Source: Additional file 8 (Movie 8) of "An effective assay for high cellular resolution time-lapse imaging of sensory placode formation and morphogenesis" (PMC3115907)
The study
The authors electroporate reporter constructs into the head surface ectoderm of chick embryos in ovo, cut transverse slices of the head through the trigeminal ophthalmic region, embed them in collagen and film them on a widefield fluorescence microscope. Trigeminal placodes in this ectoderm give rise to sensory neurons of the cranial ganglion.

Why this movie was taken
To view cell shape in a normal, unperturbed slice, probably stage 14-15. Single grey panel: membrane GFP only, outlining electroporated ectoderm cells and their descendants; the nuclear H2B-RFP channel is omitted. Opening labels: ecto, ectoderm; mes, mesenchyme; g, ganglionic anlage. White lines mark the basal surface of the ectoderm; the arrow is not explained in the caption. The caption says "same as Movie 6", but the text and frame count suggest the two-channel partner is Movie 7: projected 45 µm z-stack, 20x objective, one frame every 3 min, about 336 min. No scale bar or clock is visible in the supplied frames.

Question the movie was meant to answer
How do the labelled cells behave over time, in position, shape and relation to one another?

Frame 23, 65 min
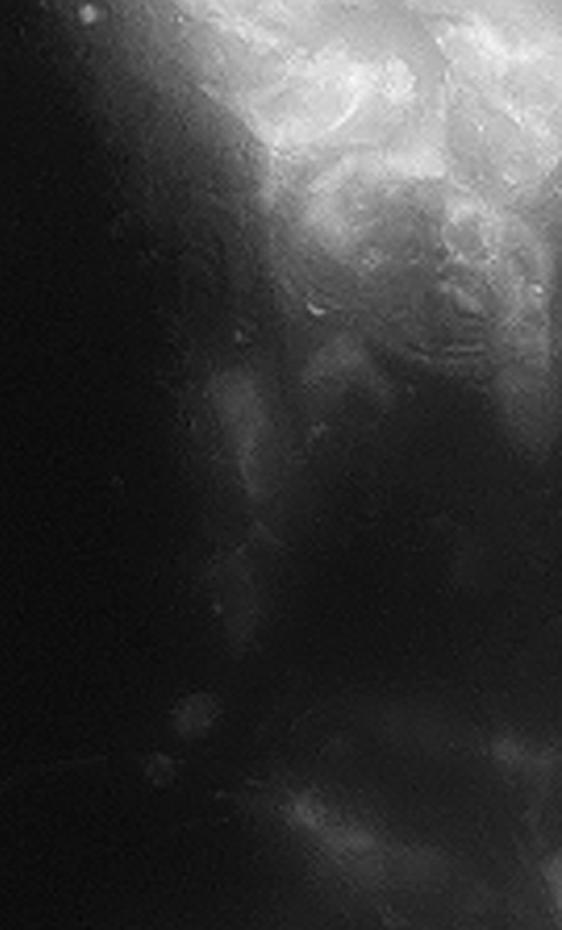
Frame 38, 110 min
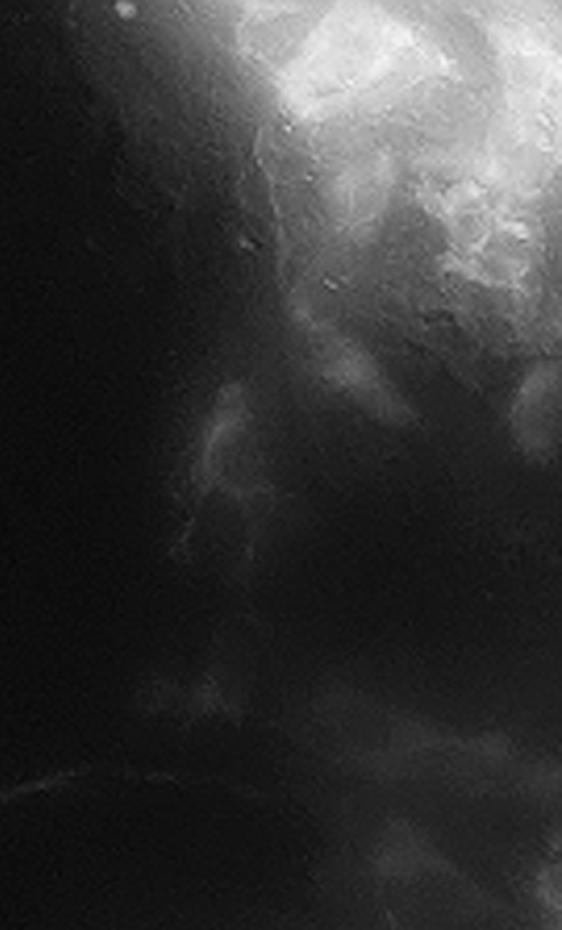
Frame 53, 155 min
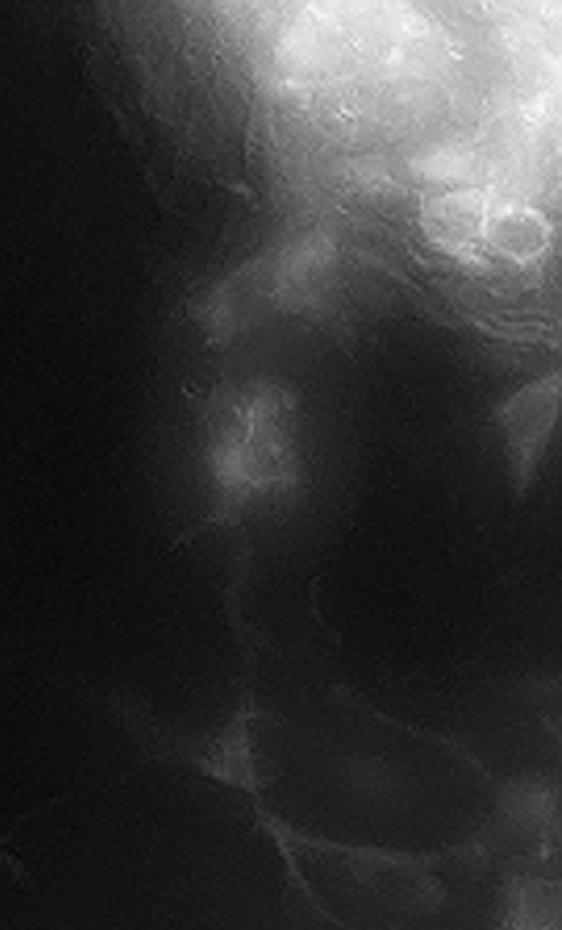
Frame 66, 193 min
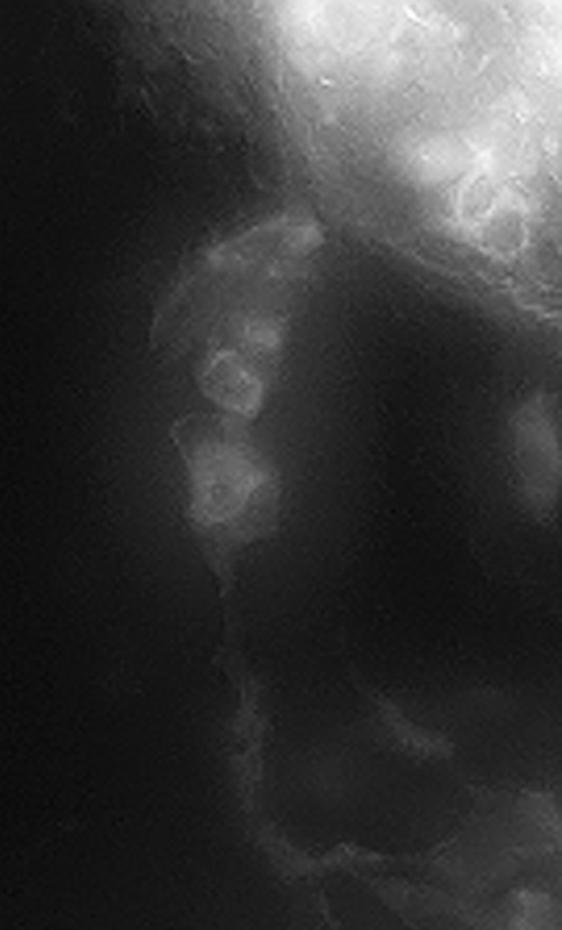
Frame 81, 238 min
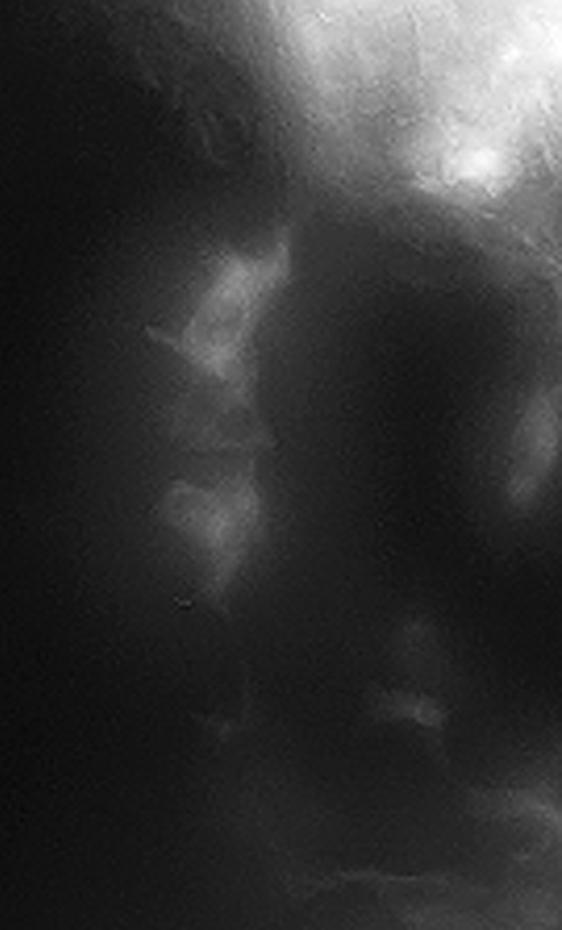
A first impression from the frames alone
Ganglion-side cell moves outward and a temporary cellular bridge links ganglion and incoming column. Frames: a thin process descends from the cluster while labelled material rises from the ganglion edge. They meet at about 152-161 min and form an almost continuous strand by 172-199, which is beaded at 211-220 and broken by 229-238. The notes, using companion nuclei, report the ganglionic cell's nucleus moving outward 3-4 nuclear diameters beforehand. Placodal cells are expected to migrate inward, so this retrograde move is unusual. Inference: an early-arrived neuron may extend a peripheral neurite or body outward that later cells use as a guide. A chance encounter or overlap in projection could look the same.

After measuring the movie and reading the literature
Temporary neuron bridge already reported; ganglion cell moves sideways
In one chick head slice, arriving sensory neurons and a cell in the forming ganglion appear joined by a thin strand for about 75 minutes, a contact the authors already reported, but the ganglion cell reaches the meeting point mainly by moving sideways rather than back towards the skin, and whether the strand guides newcomers is untested.

The first reader saw a thin bridge between arriving placodal cells and the forming trigeminal ganglion, and suggested that a ganglion cell had moved outward, against the inward stream, to build a guide. The tests that would settle this - depth, cutting the strand, a second slice - cannot be run on these projected movies. What can be checked supports the bridge but not the outward journey. All of it concerns one strand in one slice.

Movie 7 is the same recording with nuclei added. A process grows down from the column and meets a rounded cell body at the ganglion edge at about 149-158 min. The strand persists, becomes beaded after about 205 min, and has a clear gap at 226-229 min, with a faint line once more before the area blurs. A path measure exceeds both control corridors in 16 of 16 sampled frames during the contact. It misses short gaps and stays fairly high afterwards, so the break rests on viewing.

The ganglion nucleus, followed from frame 43, travels about five nuclear diameters, only about 1.3 of them up the image, and drift may supply part of that. The ectoderm is oblique, so 'up' is not 'outward'. Its net distance from ectoderm rises in 8 of 9 outlines; late on, 6 of 9 show a small approach, under half a diameter. It is not a column cell that turned back, since the column-derived nucleus is visible at the same time, though its own history before frame 41 is unresolved. A second ganglion nucleus later also moves sideways, farther from ectoderm in 9 of 9 outlines.

Evidence on guidance is mixed. The column's membrane edge does not speed up with contact. Its leading nuclei do, for about 36 min, then stall while the strand is still largely there; newcomers joining the cluster may explain this. Guidance is unsupported, not excluded.

The best account is ordinary contact between young bipolar neurons, one of them repositioning along the ganglion's edge. True touching is inferred.

The authors already report the contact: Figure 3A shows these frames with arrows at 141, 159 and 183 min, and the text says new arrivals and settled cells project towards each other. They do not mention the sideways nuclei or the strand's lifetime. Pioneer neurons guide later neuroblasts in the zebrafish otic ganglion, and sideways soma movement occurs in its olfactory placode. Movie 9 shows the same junction, not an independent repeat. What remains new is a minor detail: two nuclei and one strand.

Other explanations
1. Outward ganglion cell laying a guide (about 8%). For: B ends nearer the column in the image; slight late approach to ectoderm in 6 of 9 masks; leading nuclei spurt from 1.1 to 5.2 px/frame in the first 36 min of contact. Against: net distance to ectoderm rises in 8 of 9 masks; the membrane edge does not speed up; the nuclear edge stalls from frame 62 to 82 while the strand is largely present; more nuclei join the cluster between 53 and 60, which can shift its lower edge. Guidance is thus unsupported, not excluded.
2. Projection overlap at different depths (about 20%). For: 45 um projected widefield stack; B brightens at 51-56 and fades by 65, consistent with movement in z. Against: joined geometry over about 25 frames.
3. B is a column cell that turned back (under 5%). Against: column-derived nucleus A is visible separately over frames 45-57. B before about frame 41 is unresolved.
4. Drift or tissue shift (under 5% as sole cause). For: part of B's upward motion and a minor part of its leftward step may be shared. Against: a check gives only about 3 px lateral drift.
5. The break is only defocus (about 40% as contributor; separate question). For: blur after about frame 82, faint line at 80. Against: clear blunt ends at 77-78.

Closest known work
Nearest: PMC3115907 (opened, source): same contacts in the same cells, arrowed; left as new are only the sideways track of 2 ganglion nuclei and the lifetime of 1 strand. PMC10651105 (opened at passages): zebrafish otic neuroblasts migrate to pioneer ganglion neurons whose ablation disrupts migration; same guiding idea, different ganglion, no outward strand; it also suggests permanent cell-cell contact is not needed. PMC5561127 (opened at passages): zebrafish olfactory cell bodies move laterally while axon tips stay anchored; similar sideways soma movement, different organ. PMC9475207 (opened at passages): chick trigeminal crest-placode cadherins; nothing on this strand in passages seen. PMC2781051 could not be opened.

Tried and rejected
Automatic tracking of A, and of B before frame 41, jumps between neighbours, so those stretches were read only coarsely. The strand path score was rejected as a break detector. The cluster's nuclear lower edge after frame 82 was rejected because of blur; before that it is reported although it partly favours the guide idea. Movie 4 gave no usable ganglion contact. No micrometre conversion was made.

